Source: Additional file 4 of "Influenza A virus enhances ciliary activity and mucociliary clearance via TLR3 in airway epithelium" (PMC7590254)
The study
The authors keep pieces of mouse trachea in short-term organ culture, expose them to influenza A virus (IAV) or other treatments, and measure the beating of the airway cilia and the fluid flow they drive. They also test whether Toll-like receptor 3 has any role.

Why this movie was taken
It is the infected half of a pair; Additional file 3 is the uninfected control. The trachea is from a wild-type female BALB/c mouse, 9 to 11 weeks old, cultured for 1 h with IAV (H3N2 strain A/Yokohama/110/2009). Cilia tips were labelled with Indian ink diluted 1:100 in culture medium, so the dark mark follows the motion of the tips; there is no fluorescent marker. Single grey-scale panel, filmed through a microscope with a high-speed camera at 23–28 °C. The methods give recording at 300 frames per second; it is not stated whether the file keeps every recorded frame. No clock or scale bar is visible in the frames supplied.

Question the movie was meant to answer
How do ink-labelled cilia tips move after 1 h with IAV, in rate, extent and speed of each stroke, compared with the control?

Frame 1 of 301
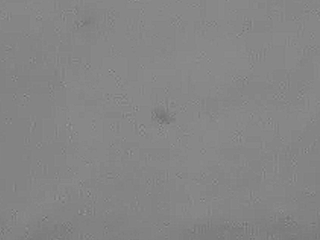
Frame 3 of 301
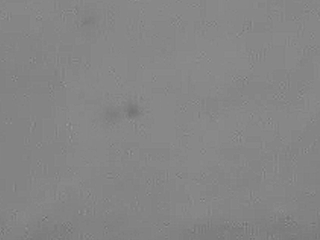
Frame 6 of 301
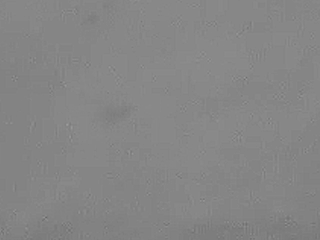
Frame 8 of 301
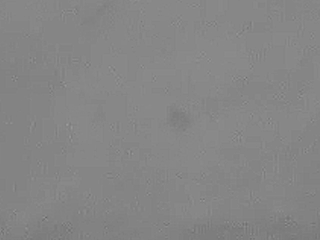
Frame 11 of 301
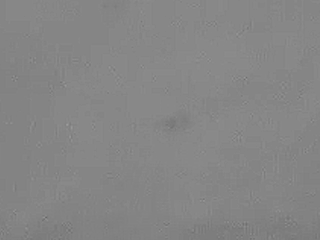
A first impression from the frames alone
Rate and reach are both high, implying a several-fold difference in tip speed. The tips beat about every 10.5 frame intervals and sweep a little over three mark-widths. Against the control values in the summary (15.7 intervals, sweep about 2.6 times smaller), mean tip speed would be roughly four times higher, and mid-return speed roughly five times. Faster beating need not bring a wider sweep, so having both is notable. Viscous load rises with tip speed, so the change would imply much greater dynein output, a different bend shape, or both. A sweep ratio this large is also what different magnification, cilium length, labelled position or viewing tilt would give. It should be split into rate and geometry before being credited to virus.

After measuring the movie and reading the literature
Two cilia differ widely; virus effect on sweep unproven
The one ink mark filmed after flu virus beats 1.5 times faster per frame and sweeps about 2.3 to 2.6 times farther than the one control mark, but this is one against one, and the paper's own group measurements (about 30 marks each) show a faster beat with no wider sweep.

The deciding tests are missing: no cilium is followed before and after virus, there is no side view, and optical scale and true frame rate are unknown for both files. What follows rests on one infected mark against one control mark.

The reader's measurements hold up. The infected mark completes a beat every 10.46 frames and sweeps 73.9 px over 28 cycles. The control takes 15.72 frames and sweeps 29.0 px over 18 cycles. The ratios are 1.50 for rate, 2.55 for sweep and 3.84 for mean tip speed. Ghost images affect 85 of 301 infected frames, but without them the sweep is still 71.8 px, and all 28 infected cycles exceed every control cycle. The fast stroke is covered by one or two frames, so its peak speed is rough.

I then split rate from geometry. Traces of an earlier pixel grid show that the infected file was enlarged about 1.52 times, and the control about 1.39 times with an 11-degree turn; block-based cross-checks were only partly successful. Correction leaves a sweep ratio of about 2.33 and a speed ratio of about 3.5.

Several measurements sit badly with a simple reading. At the stated 300 frames per second the infected mark would beat at 28.7 Hz, above the published maximum of 23.44 Hz. The kymographs said to come from these movies give about 19.8 and 15.2 Hz, and a sweep ratio near 1.4 by eye. Absolute speeds, and perhaps scale, are therefore unsafe.

The source paper answers the group question. With about 30 marks per condition, beat rate rises 1.33-fold and stroke speeds 1.14- and 1.19-fold, while amplitude is 6.74 versus 6.54 um. The per-experiment rate ratio is 1.37. Amplitude is also unchanged in knockout tissue with IAV and with polyI:C. If the errors are over about 30 marks, a gap of 2.33 or more in this direction would arise in about 8% of random pairs, which is low but not remarkable for a chosen example.

The best reading is a modest, already reported rise in rate plus a difference between two unrelated marks (65%), with different optics the main rival (25%). Extra dynein output or a changed bend shape is untested. Other stimuli can raise rate and reach together, while the same ink method with a drug showed rate rising without reach.

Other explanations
1. Different optical magnification or calibration (about 25% as main cause of the sweep gap).
For: two camera models; different digital scaling and rotation; kymographs with 4 um bars give about 3 vs 4 um, 1.4x rather than 2.33x (by eye).
Against: digital scaling accounts for only about 9%; marks are of similar size, although ink clumps are no ruler.

2. Virus truly widened this cilium's sweep (about 5%).
For: rate and amplitude rise together with other stimuli (PMC11312401, PMC10707002).
Against: no amplitude change in WT with IAV, KO with IAV, or WT and KO with polyI:C (Figs 1f, 2f, 4f, 4l).

3. Label position, tilt or length (folded into the best reading; no side view, so not separable).

4. Unequal frame rates (concerns the rate ratio only).
For: at 300 fps the marks would beat at 28.7 and 19.1 Hz, the IAV one above the published maximum of 23.44 Hz and the control just above 18.75 Hz. The kymographs give about 19.8 and 15.2 Hz, ratio 1.30 not 1.50.
Against: cannot change sweep; one common lower rate leaves 1.50 intact.

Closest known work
PMC7590254 (source, opened): nearest. Same conditions; rate and stroke speeds rise, amplitude does not. Differs from the reader's reading in having no group change in sweep.
PMC9080152 (passages opened): same ink method and cameras as the source; glycopyrronium raised CBF and stroke speeds with unchanged amplitude (4.18 vs 4.23 um). Drug, not virus.
PMC11312401 (passages opened): isolated mouse tracheal cilia; higher pH raised both rate and bend distance (0.6 to 1.5 um). No virus.
PMC10707002 (abstract and introduction passages): ambroxol raised rate and bend angle by about 30%. No virus.
Searches 23, 24, 25, 29, 33 found no other paper on early IAV and beat amplitude. Left as new: nothing beyond a one-against-one difference that the group data do not support.

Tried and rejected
Digital zoom as the whole cause: rejected; 1.52 and 1.39 still leave about 2.33x.
Ghost frames inflating sweep: rejected; clean frames give 71.8 px.
Field drift in the control: rejected by the static speck.
Larger mark inflating sweep: rejected; the IAV mark is slightly smaller.
Near-repeated frames causing the rate gap: not supported; few, and periods are regular.
Second IAV mark as a replicate: fails, it drifts out of view.
First lattice search returned nothing, rerun in a check.
Published CBF values fit steps of 1.172 Hz (300/256) in Figs 1, 2, S4 but 0.853 Hz in Fig. 4; sampling or FFT settings may vary. Not pursued.

